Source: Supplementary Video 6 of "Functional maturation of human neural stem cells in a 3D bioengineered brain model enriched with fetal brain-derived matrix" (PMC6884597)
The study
The authors grow human induced neural stem cells (reprogrammed from neonatal foreskin fibroblasts) in ring-shaped, laminin-coated porous silk scaffolds filled with collagen I gel, alone or supplemented with decellularized fetal or adult pig brain extracellular matrix (ECM). They test how the matrix affects differentiation into neurons and astrocytes, and cell function.

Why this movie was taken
It is one of six live calcium recordings (three matrix conditions, at 3 and 7 months). This one is the unsupplemented condition (collagen I, no brain ECM) at 3 months. Cells were loaded with Fluo-4, a dye that brightens when calcium rises; it is not specific to one cell type. No stimulus is described; the recording is of spontaneous activity. Single greyscale panel, fluorescence microscope (Keyence BZ-X700), 37 °C. Recorded at 20 frames per s (50 ms apart), 500 frames, about 25 s of real time, played at 50 frames per s. No clock or scale bar is visible in the frames supplied.

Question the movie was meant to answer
Is there spontaneous calcium activity in this culture at this age, and if so, where and with what timing?

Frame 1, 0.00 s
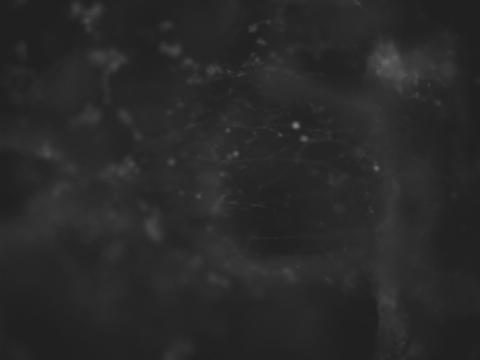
Human induced neural stem cells have had three months to differentiate here inside a silk sponge filled with collagen I, with no brain ECM added. Out-of-focus cells and clumps appear to line the scaffold walls, whose haze may include silk autofluorescence. The walls seem to frame a darker, gel-filled pore, where small round bodies, probably somata, sit among thin processes. Several of these processes run long and roughly parallel across the gel, so cells have extended neurite-like projections through the collagen, though shape alone cannot separate neurons from astrocytes or show that synapses exist.

Resting cells keep cytosolic calcium near 100 nM by pumping it out or into the ER. In neurons, action potentials open voltage-gated channels, and calcium typically jumps within tens of milliseconds and clears over a second or so; astrocytes more often release ER calcium through IP3 receptors, over seconds. Fluo-4 reports either, so timing and spread will be the main clues to whether cells fire spontaneously, alone or together.

For now, most cells are dim, and two neighbouring round bodies in the pore are brightest. They could be mid-transient, heavily dye-loaded, or unhealthy with sustained high calcium; a single frame cannot decide, so this is only a provisional baseline.

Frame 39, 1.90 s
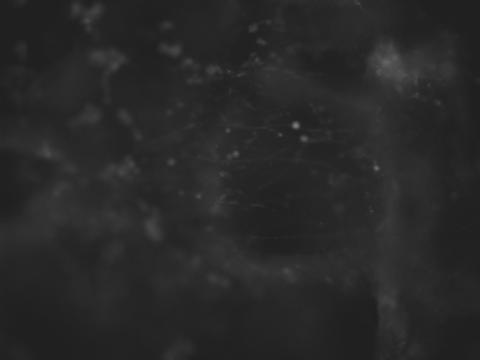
No cell visibly fires over these two seconds: somata in the pore, and the blurred clumps along the scaffold, hold their calcium signal at about the level they started with. The two brightest neighbouring bodies stay bright throughout, which weakens the idea that they were caught mid-transient. A neuron's calcium after a spike or short burst would usually have begun to fall by now as pumps and exchangers clear it. Heavy dye loading or sustained high calcium fits better, though a slow astrocyte-type plateau lasting many seconds remains possible.

Some thin processes look fainter, but fine detail softens across the gel at the same time, so this is probably compression rather than falling calcium. Nor does any signal spread from cell to cell. Quiet stretches are expected even in active cultures, because spontaneous events can be many seconds apart, so this interval shows only that firing here is neither continuous nor widespread.

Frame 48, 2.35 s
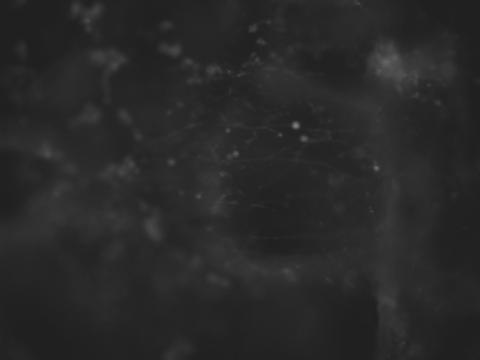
The culture stays quiet for another half second: no soma in the pore and no clump along the scaffold shows a calcium rise of its own. The two brightest neighbouring bodies brighten by only a few per cent, and the scaffold haze and the nearly empty gel brighten with them, so this is a change in the light or the encoding of the whole field and not calcium. Their steadiness against that background again fits heavy dye loading or sustained high calcium better than a brief spike-driven transient.

Some of the thin processes crossing the upper part of the pore become easier to trace, including one running toward the small body beside the bright pair. They do so while the whole field gains about 2%, and no soma gains more than its surroundings do. That points to recovered light and fine detail and not to calcium entering neurites, and it supports the earlier view that their fading was an imaging effect. Single spikes could still go unseen, because a one-spike Fluo-4 signal in such dim, partly defocused cells may be too small to show.

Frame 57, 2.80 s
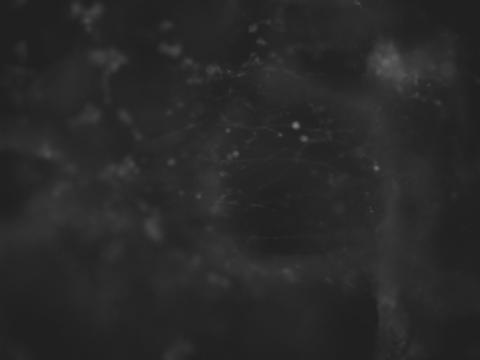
The culture remains at rest through this half second: neither the somata in the pore nor the blurred cells and clumps along the neighbouring scaffold show a calcium rise that lasts beyond flicker. A burst of spikes would probably leave a soma brighter for several hundred milliseconds, because calcium clears more slowly than it enters, so a sizeable burst in the in-focus cells should have been noticeable. Isolated spikes, or activity in defocused cells, could still be hidden.

The two brightest bodies have now kept much the same level for nearly three seconds, which makes repeated brief transients an unlikely explanation but still does not separate dye loading from sustained high calcium. Faint processes in the pore change slightly in clarity with no calcium front moving along them, so they give no evidence of signalling between cells.

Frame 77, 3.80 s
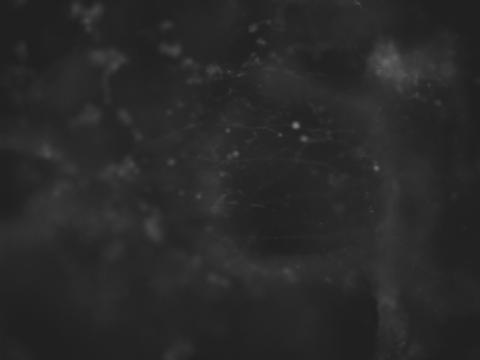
The culture stays at rest for another second: no soma in the pore, nor any of the blurred clumps along the scaffold, shows a calcium rise or fall beyond flicker. The bright pair and the dimmer bodies around it keep the same relative brightness, so no cell is shifting its calcium balance relative to its neighbours, even slowly. A gradual astrocyte-type release from the ER might have shown as a steady climb over this second, and none is apparent.

The silence now starts to limit how active these cells can be. If each of the ten or so clearly visible bodies were a live cell producing a detectable transient every ten seconds, about four events would be expected by now. Visible events are therefore probably rarer than that, or confined to a few cells. Immature excitability, weak synaptic drive or poor detection of small signals could each explain this, and the frames cannot choose between them.

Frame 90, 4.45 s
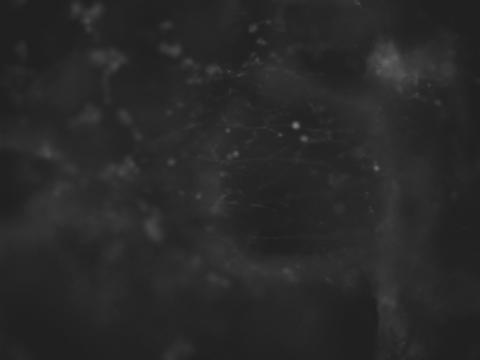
The culture stays at rest for another two-thirds of a second: no soma in the pore and no clump along the scaffold shows a calcium rise that outlasts flicker, and the bright pair changes only as much as its surroundings. One small body at the pore's edge, near the short oblique processes, ends slightly fainter. Its signal wavers on the way rather than falling smoothly, and by the end the gel, the scaffold and the other somata have all dimmed by about 2% as well, so this is mostly a field-wide drop in light or encoding and not a cell clearing calcium after a spike.

Coordinated activity would be easier to detect than a lone spike, because many cells, even defocused ones, would brighten together without the cell-poor gel doing the same. Nothing like that has appeared in the frames so far, so there is no sign yet of a network burst. Bursts in young human neuronal cultures can be tens of seconds apart, however, so about 4.5 seconds of quiet cannot show that these cells lack functional connections.

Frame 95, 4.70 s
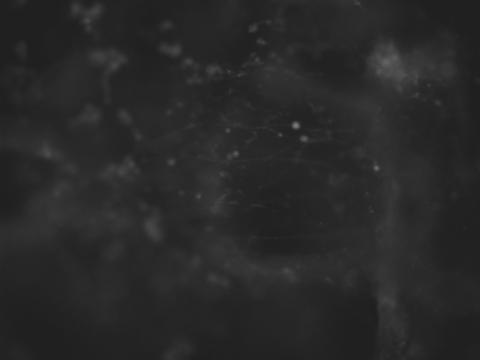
The culture stays at rest for another quarter second, with no soma in the pore and no clump along the scaffold showing a calcium rise of its own. The window is short, but a neuron's spike-driven calcium entry is fast: Fluo-4 would be expected to step up within one or two frames and then decay over many more. No in-focus body shows that pattern, so none appears to have started a sizeable burst here. A slow astrocyte-type release could not be judged over so brief a time.

The small body beside the short oblique processes, which ended slightly fainter last time, is about as clear as before or a little clearer, without a distinct step. The bright pair, the gel and the scaffold regain nearly 2% over the same quarter second, so this body's fading and recovery follow the whole field and are not calcium clearance and entry.

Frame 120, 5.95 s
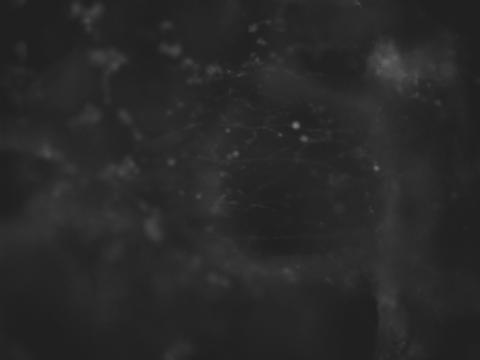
The culture stays at rest for another 1.25 seconds: no soma in the pore and no clump along the scaffold shows a calcium rise beyond flicker. This interval is long enough for a burst-driven neuronal transient to rise and largely decay, yet the small bodies along the pore's edge and the blurred cells beside them keep their brightness relative to their surroundings throughout.

In the last tenth of a second every cell dims by about 2%. That could be mistaken for the end of a shared calcium event, but the scaffold and the nearly empty gel dim at the same moment and by about the same fraction, so it is a fall in light or encoding across the field. Several fine processes lose clarity with it.

The bright pair has now held a nearly steady level for about six seconds. A slow astrocyte-type plateau is becoming less likely, though Fluo-4 brightness alone still cannot separate heavy dye loading from high resting calcium. At the rate assumed earlier, about six detectable events would be expected by now, so the case for rare or undetectably small activity in the visible cells grows stronger.

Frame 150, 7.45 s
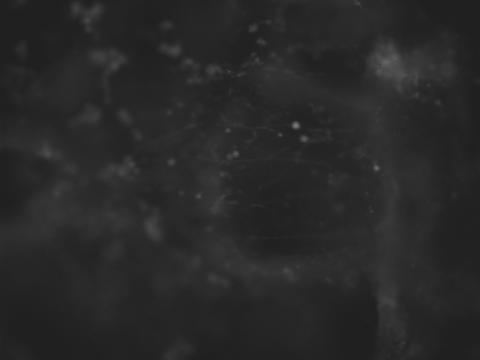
The culture stays at rest for another 1.5 seconds: the somata at the pore's edge, the bright pair and the elongated defocused clump beside the scaffold keep their brightness relative to their surroundings. All of them dim by about another 1% at first and then recover over the next second, but the cell-free gel and the scaffold follow the same course, so this is not a slow shared calcium rise. Some processes, including the long ones crossing the pore, become a little easier to trace as that light returns. Every second frame here repeats the one before, so events can be timed only to about a tenth of a second, still fine enough for a burst that decays over many frames.

The quiet also bears on signalling between glia. In astrocyte cultures, calcium waves travel at roughly 20 µm per second near their origin, where gap junctions carry them, and about 9 µm per second farther out, where released ATP does (PMC5640625), so a wave could have reached an adjacent cell in this time. No neighbours brighten one after another, so no such wave is evident here. This does not show that the cells are uncoupled, because a wave first needs a cell to start it, and none visibly does.

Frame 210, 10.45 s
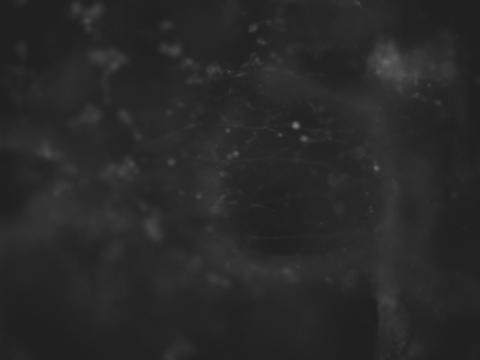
The culture stays at rest for another three seconds, the longest stretch so far: the somata in the pore, the bright pair and the defocused clumps beside the scaffold all keep their calcium levels within flicker. This is long enough for an astrocyte releasing ER calcium through IP3 receptors to show a clear climb, and none does. A brief, small neuronal transient could still have been missed. Fine processes at the pore's edge sharpen and soften without any front moving along them, as before.

At the rate assumed earlier, about ten detectable events would be expected by now, so if the visible bodies are live and the dye is responsive, they are probably firing much less often or too weakly to detect. The bright pair has not faded noticeably, so if its signal is Fluo-4, these cells are not losing dye quickly through ruptured membranes. Constant brightness could also come from autofluorescent, dead or dying cells, and does not by itself show health.

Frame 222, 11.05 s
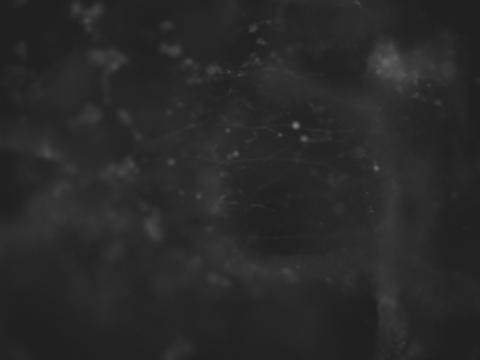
The culture stays at rest for another 0.6 seconds: no soma in the pore shows the abrupt calcium step and slower decay expected of a neuron firing a burst, and the bright pair keeps its level. The elongated defocused clump and the cell cluster beside it, near the scaffold, also hold steady. This is too short to judge a slow astrocyte-type release alone, but it continues a flat baseline.

Long processes crossing the upper pore end slightly easier to trace while a faint one lower down becomes harder to see. Such changes break off at the edges of square compression blocks instead of following a neurite, and no nearby soma responds, so compression is likelier than calcium entering or leaving neurites. Silent somata do not exclude subthreshold synaptic input: small depolarizations that open few voltage-gated calcium channels would leave little Fluo-4 signal. The cells could therefore be receiving input without firing, but nothing here shows it.

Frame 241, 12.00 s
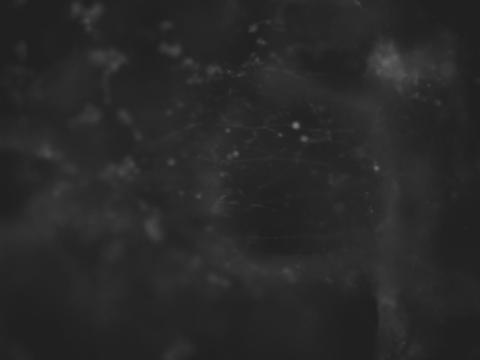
The culture stays at rest for nearly another second: the somata at the pore's edge, the bright pair, and the elongated defocused clump with the cell cluster near it all hold their calcium levels within flicker. The short oblique processes at the pore's edge look slightly crisper at times, but no calcium front moves along them and no adjoining soma brightens, so they give no sign of local calcium entry.

About halfway through the recording, the silence can be turned into a rough limit. If ten visible bodies are live, dye-responsive cells firing independently at similar rates, no events in 12 seconds makes an average above roughly one detectable event per cell every 40 seconds unlikely. That still allows slow, sparse spontaneous activity, or a few active cells among silent ones. It does not limit synchronized bursts as tightly, because cells that fire together count as one event, and bursts many seconds apart could still fall in the remaining half.

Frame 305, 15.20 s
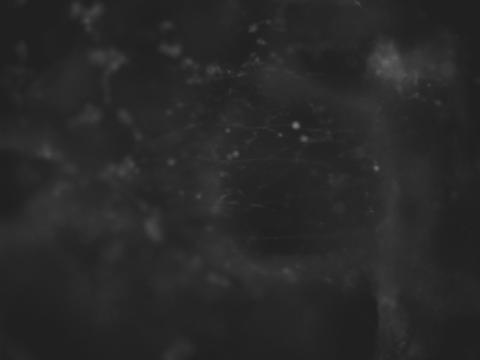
The culture stays at rest for another three seconds: the bright pair, the small somata along the pore's edge and the defocused elongated clump beside them all hold their calcium signal within flicker. No rise builds and decays over seconds, as a prolonged neuronal burst or astrocytic ER release would be expected to do, although a small transient shorter than about half a second could have been missed. The long processes crossing the pore shift slightly in clarity, again without a travelling front or a response in a nearby soma.

With 15 seconds quiet, the earlier limit tightens modestly, to roughly one detectable event per cell every 50 seconds, under the same assumptions. Long neurite-like processes therefore do not by themselves indicate frequent firing. In developing human neurons generally, outgrowth can precede mature excitability and synaptic drive, and these cells may probably be at such a stage, but poor dye response or cell health could produce the same silence.

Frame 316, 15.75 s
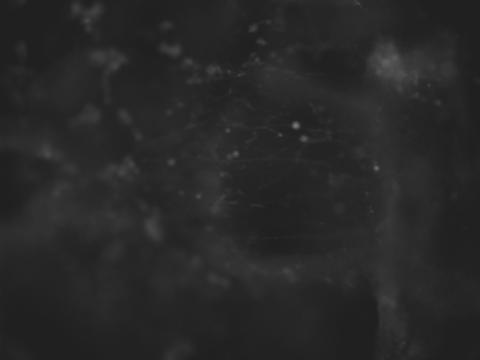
The culture stays at rest for another half second: no soma in the pore steps up and decays as a bursting neuron would, and the defocused clumps beside the scaffold keep their calcium signal within flicker. The window is too short to judge a slow astrocytic release on its own. The long processes crossing the gel and the short ones at the pore's edge vary slightly in clarity, in patches bounded by compression blocks and out of step with one another, so compression remains the likelier cause.

The dimmer of the two brightest bodies appears to continue into a thin process, and both hold steady. If they are connected, this is probably a cell with a neurite rather than rounded debris, and its constant signal would reflect retained dye or a stable calcium level. The process could instead merely pass over or under the body, because widefield imaging merges depths, so this does not show that the cell is excitable or healthy.

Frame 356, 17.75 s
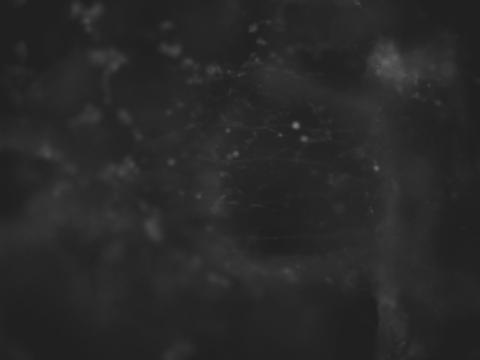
The culture stays at rest for another two seconds: the cell cluster and elongated clump beside the scaffold, the small somata between them and the pore, and the bright pair all keep their calcium signal within flicker. Two seconds would probably be enough to see a neuronal burst rise and largely decay, or an astrocytic ER release begin to climb, and neither appears.

The clusters are where cells lie closest together, so contacts or gap junctions could most easily synchronize them there. Their blurred light pools several cells, which would hide one cell's small transient but should still reveal a shared rise. Its absence argues against joint activity in these clusters during this interval, not against coupling itself. Under the earlier assumptions, the limit on independent firing is now about one detectable event per cell per minute. The thin process beside the dimmer bright body remains in place without brightening, so it adds no evidence of excitability.

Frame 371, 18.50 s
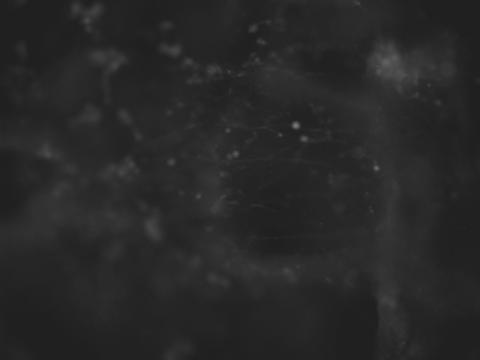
The culture shows no clear firing for another three-quarters of a second: the bright pair, the small compact body against the far scaffold wall and the large diffuse clump above it all keep their calcium signal within flicker, and no cell shows the quick step and slower decay of a neuronal burst. One body comes closest to changing. The larger of two touching bodies at the pore's edge ends about 6% brighter against its surroundings, after a gradual climb. The gain is concentrated in the lower part of the body, weakens abruptly at the edge of a compression block, and is absent from its touching partner, so it is probably compression, though a weak, slow rise in this one cell cannot be excluded.

The compact body by the far wall is smaller than the bright pair, so it could be a small soma, a swelling on a process or a dye-filled fragment. In small neuronal compartments, calcium generally rises and clears faster than in somata because membrane area is large relative to volume. Its steadiness therefore gives no sign of local spike-driven entry. The large clump is less informative, since silk autofluorescence and pooled out-of-focus light could dilute one cell's transient.

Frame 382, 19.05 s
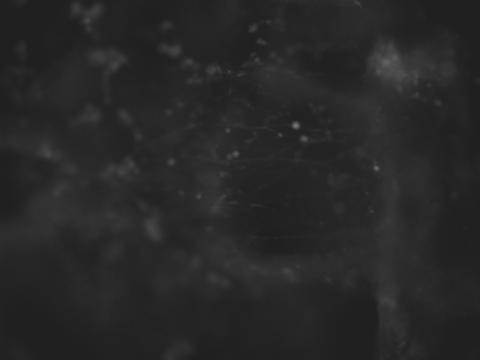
The culture stays at rest for another half second: the isolated round body farther from the pore and the bright pair keep their calcium signal within flicker, and the larger of the touching bodies at the pore's edge stays at the slightly higher level it had reached, without rising further or decaying. No soma steps up and decays as a bursting neuron would, and the interval is too short to judge a slow astrocytic release. Some long processes and the fine detail around the short oblique ones shift in clarity while the whole field, gel included, dims by about 2%, so light and compression explain this better than calcium does.

The touching bodies could be two neighbouring cells or one cell with a swelling or fragment beside it. The smaller one did not follow the larger one's doubtful gain, but a change that may be compression is no test of coupling. Nor can the continuing quiet be blamed on the missing brain ECM: matrix composition could affect neuronal maturation, but that needs comparison with the supplemented cultures, and cell health and dye response remain alternatives.

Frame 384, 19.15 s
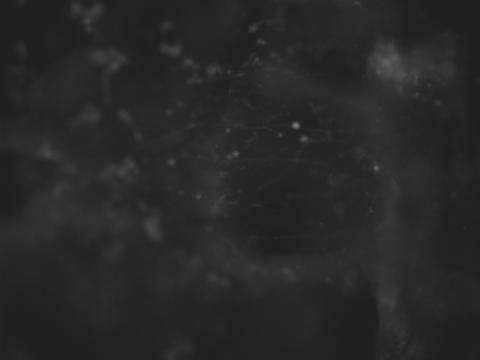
The culture stays at rest over this tenth of a second: the touching bodies at the pore's edge hold their level, and the bright pair and the elongated clump beside the scaffold change no more than their surroundings do. A neuron starting a burst could step up within one or two frames, and no in-focus soma does so on its own; slow astrocytic release cannot be judged in so short a time.

Many processes become easier to trace in the last frame, across the upper pore and in its lower part. An action potential typically crosses a neurite within milliseconds, so at 50 ms per frame its calcium entry would look simultaneous, and the lack of a moving front would exclude only slow waves. The stronger argument against calcium is that the nearly empty gel and the scaffold brighten by about 2% in the same two frames, and that fine detail changes in square compression blocks instead of along processes.

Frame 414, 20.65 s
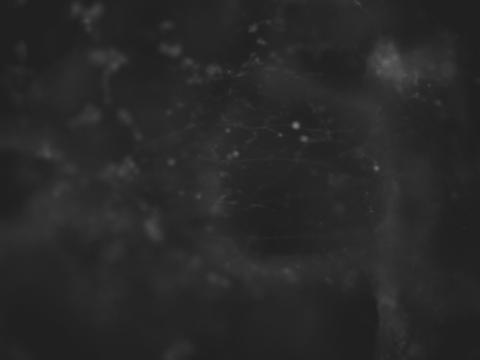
The culture stays at rest for another 1.5 seconds: the isolated round body, the touching bodies at the pore's edge, the elongated clump beside the scaffold and the bright pair all keep their calcium signal within flicker. A burst large enough to raise somatic calcium for half a second or more should have shown, as should the start of a strong astrocytic release; a brief single-spike signal could still be missed. Some long processes end clearer while a faint oblique one lower in the pore fades, with no soma changing, so this still looks like compression.

Under the earlier assumptions, the limit is now about one detectable event per cell every 70 seconds. One possible cause is immature membrane properties: young neurons often rest at depolarized potentials that inactivate many sodium channels, so they may rarely fire without input. Calcium imaging cannot measure that, and poor health or dye response remains possible.

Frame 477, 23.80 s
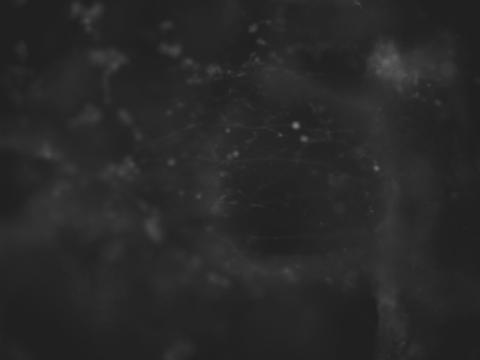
The culture shows no clear firing for another three seconds: the bright pair, the touching bodies at the pore's edge and the compact body by the far scaffold wall keep their calcium signal within flicker. One blurred body in the cluster beside the scaffold brightens by about 7% against its surroundings for roughly a second from about 21.8 s, then returns. That is the time course of a small, slow transient, but the gain ends at the edges of a single compression block and is no larger than dips seen elsewhere, so it is not convincing. A sustained neuronal burst or a strong astrocytic ER release should have stood out more clearly.

With almost the whole recording seen, the limit under the earlier assumptions is about one detectable event per cell every 80 seconds. No shared rise has appeared either, so network bursts repeating regularly would have to be spaced by more than about 20 seconds; randomly timed bursts averaging 20 seconds apart could still be missed about three times in ten. A depolarizing stimulus such as high potassium, or ATP for glia, could show whether these cells can respond. Without one, quiet but viable cells cannot be told from unhealthy or poorly reporting ones.

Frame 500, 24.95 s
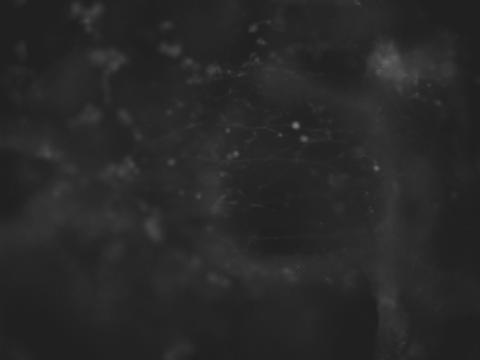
The culture ends the recording at rest. Over this last second the bright pair, the compact body by the far scaffold wall, the bodies at the pore's edge and the blurred clumps all keep their calcium signal within flicker. Some processes and fine specks gain or lose clarity with no soma responding, as compression would produce.

The frames therefore give no convincing evidence of spontaneous calcium activity in this collagen-only culture over 25 seconds, so they cannot say where or when its cells fire. In the brighter bodies, a rise of about a fifth of the cell's signal above its surroundings, decaying over a quarter of a second or more, would have stood out from the fluctuations; rises below about a tenth would usually be lost.

Cells have extended long neurite-like processes, but excitability remains unproven. Immature membrane properties or weak synaptic drive are plausible causes of the quiet, as are poor health, poor dye response and transients too small or brief to detect.

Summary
After three months in collagen-filled silk, cells and clumps appear to line the scaffold walls, while small somata and long, thin processes occupy a gel-filled pore. Spike-driven calcium entry should brighten Fluo-4 quickly and fade as pumps clear it; astrocytic ER release should build over seconds. Neither pattern was convincingly present from 0 to 24.95 s, and there was no shared rise or cell-to-cell wave. All cells dimmed and brightened together by about 2–3% at times, for example in a dip near 6 s, and the field ended about 5% dimmer, but cell-poor gel and silk did the same, so this reflects light, bleaching or encoding and not calcium. Two bodies came closest to an event: one of a touching pair at the pore's edge gained about 7% near 18 s, and one in a cluster beside the scaffold about 7% near 22 s. Both gains were sharply limited by the edges of compression blocks, so they are doubtful. The two brightest neighbouring bodies stayed bright throughout, which fits heavy dye loading, sustained high calcium or autofluorescence better than repeated brief transients. Thin processes varied in clarity independently of one another and in block-shaped patches, so compression is the likeliest cause. If ten visible bodies were live, dye-responsive and independent, average rates above about one detectable event per cell every 80 seconds are unlikely.

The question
The movie answers only partly: I found no convincing spontaneous calcium activity, so it gives neither a place nor a timing for it. In the brighter bodies, transients of about a fifth of the cell's signal above its surroundings would have been detected even with a quarter-second decay; those below about a tenth would usually be lost in compression, as would activity in defocused cells, and rare bursts could fall outside 25 seconds. For comparison, Fluo-4-loaded human iPSC-derived neurons averaged 2.2 transients per 5 minutes at day 32 and 4.7 at day 55 (PMC4114788), so ten such cells would give about two to four events in 25 seconds; silence is somewhat unexpected but not impossible. The companion movies show that activity can be seen in such recordings. At 3 months, 12 of 127 bright bodies in the fetal-ECM field and 2 of 92 in the adult-ECM field rose and fell repeatedly by an amount that no body here repeated three times (0 of 136), and the collagen-only culture at 7 months fluctuates strongly. This is one field per condition, with different focus and display scaling, so it does not establish an effect of brain ECM or age.

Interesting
First, several long processes cross the pore roughly parallel. They may follow collagen fibres or tension between walls, or one another. I am fairly sure of the alignment, unsure of the cause. Imaging collagen by second-harmonic or reflectance microscopy with βIII-tubulin and GFAP staining would test fibre guidance and cell type; altering fibre alignment would test cause.

Second, the bright pair holds a steady signal, and the dimmer body seems to continue into a process. It could be a dye-rich living cell or a damaged one. I am confident of the steadiness, not of the health or connection. An unloaded control, viability stain, ratiometric calcium dye and confocal stack would help.

Third, larger blurred clumps seem to gather on the scaffold, with smaller, sparser bodies in the pore. Cells may prefer laminin-coated silk, or may have stayed where seeded. My confidence is low because focus and autofluorescence differ; nuclear staining in depth and laminin-free scaffolds would test it.

